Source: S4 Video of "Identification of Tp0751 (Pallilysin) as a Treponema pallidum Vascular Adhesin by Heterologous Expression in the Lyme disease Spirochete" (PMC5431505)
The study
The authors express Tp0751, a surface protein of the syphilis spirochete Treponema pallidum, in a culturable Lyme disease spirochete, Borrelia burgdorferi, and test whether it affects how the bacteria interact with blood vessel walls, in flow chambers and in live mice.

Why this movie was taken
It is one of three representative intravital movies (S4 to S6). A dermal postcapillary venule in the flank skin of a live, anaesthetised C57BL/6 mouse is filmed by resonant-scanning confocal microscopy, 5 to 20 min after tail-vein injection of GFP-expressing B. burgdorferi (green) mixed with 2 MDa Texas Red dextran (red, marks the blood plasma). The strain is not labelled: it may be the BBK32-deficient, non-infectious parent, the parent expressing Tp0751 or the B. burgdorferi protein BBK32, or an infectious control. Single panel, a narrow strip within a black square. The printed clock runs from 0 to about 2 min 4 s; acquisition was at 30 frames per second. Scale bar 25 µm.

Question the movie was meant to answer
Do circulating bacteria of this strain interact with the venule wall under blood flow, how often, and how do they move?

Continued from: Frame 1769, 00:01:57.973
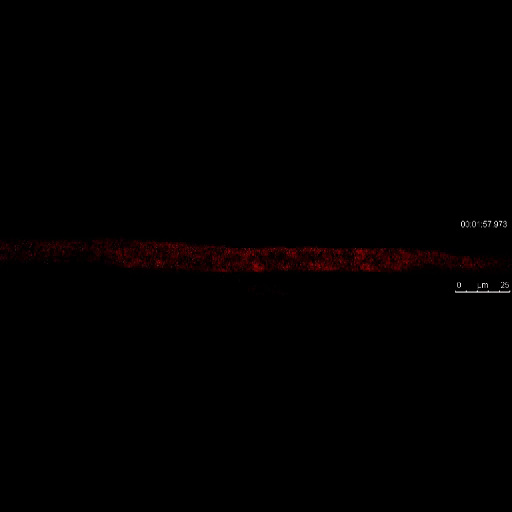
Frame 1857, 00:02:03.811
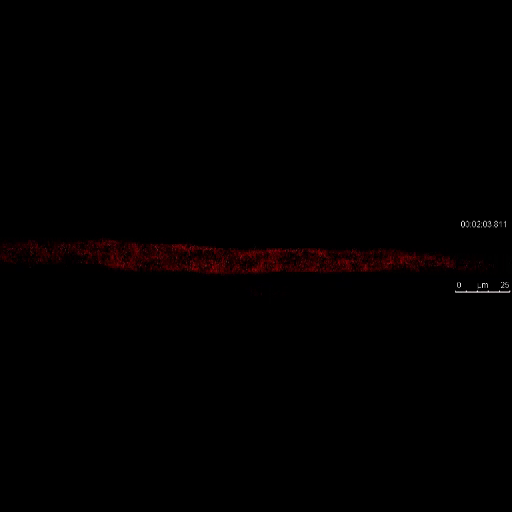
Blood keeps perfusing the venule to the end of the movie, and no spirochete takes hold of its wall in these last six seconds. I see no GFP-positive body on the endothelium or in the lumen in views about 0.3 s apart. The dextran-bright spot beside the wall is gone within about a second, and wedge-shaped plasma pockets near 1 min 59.8 s are also replaced, as expected for plasma between passing groups of red cells. Calibre and barrier look unchanged over this stretch.

Across two minutes, four clear GFP-positive visitors crossed: at about 1 s, 38 s, 1:14 and 1:15. Three kept close to flow speed, and only the one at 38 s slowed, for about half a second. None stayed, and none has appeared since 1:15.5. That would suit a poorly adhesive strain such as the BBK32-deficient parent, but this is a guess. In earlier skin work even infectious bacteria made mostly transient contacts, about 89%, and a non-infectious strain made 94% fewer of them (PMC2542414). Few circulating bacteria, and poorer focus late in the movie, would also give few events, so strain cannot be settled here.

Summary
This dermal venule, about 14–15 µm wide at first, carries blood past a thin endothelium where adhesins such as BBK32 can slow *B. burgdorferi*. Dextran stayed within the wall, with no gross leak, and its pattern kept rearranging, so blood kept flowing. A deep fade near 18–19 s reversed only to about half the earlier level. Over the whole movie the lumen signal fell to roughly a third and its apparent width shrank by 2–4 µm mid-venule. Skin drifting out of the midplane explains this best, though slight narrowing of the venule is not excluded.

Four clear GFP-positive visitors crossed, all toward the tapering end. At 0.5–1.1 s a long, bent spirochete passed at about 270 µm/s. At 37.9–38.9 s one met the wall, slowed to about 30 µm/s for roughly 0.6 s, then left. At 1:14.2–1:14.7 a compact body passed at 370–430 µm/s. At 1:15.2–1:15.5 a straight spirochete ran along the wall at about 310 µm/s. A 2–3 µm GFP spot at 14.7 s remains unexplained.

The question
Circulating bacteria of this strain rarely interact with the wall here. One probable tether in two minutes, at 38 s, interrupted otherwise flow-driven transport. The wall-side passage at 1:15 showed no measurable slowing, since a dextran-bright spot moved beside the wall at about 220 µm/s. No bacterium visibly arrested or dragged for seconds. Contacts shorter than about 0.3 s, or on wall out of focus, could be missed.

GFP-positive bodies appear in about 2% of the views examined here, but in about 57% and 78% of those in the companion movies S5 and S6. There, some creep along the wall at 10–60 µm/s or stay in place, so such events are recognisable when they happen. The scarcity fits a poorly adhesive strain, such as the BBK32-deficient parent. In earlier skin work a non-infectious strain made 94% fewer transient interactions than infectious bacteria, and adding BBK32 alone restored them (PMC2542414). It remains a guess: the number of bacteria in the blood is unknown, and this movie alone cannot show what Tp0751 does.

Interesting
1. The spirochete at 38 s moved fast, slow, then fast. A residual adhesin may give this strain weak, sub-second tethers without BBK32. Confidence is moderate for the slowing and low for the cause, because the bacterium was dim and probably out of focus while slow. Imaging the wall in three dimensions at full rate, with and without anti-fibronectin, would test it.

2. The long spirochete at 1 s bowed downstream across most of the lumen. Flow may bend long bacteria so that their ends reach the slow layer at both walls, raising contact without any adhesin. Confidence is moderate for the bend, low for the effect. Comparing end positions and contact rates at different flow speeds would test it.

3. The body at 1:14 was about 10 by 5–6 µm. Bent bacteria look compact in the companion movies too, and all GFP-positive bodies brighten the dextran channel, so a tumbling spirochete is likelier than a leukocyte carrying bacteria. Confidence is moderate. Labelling leukocytes would settle it.

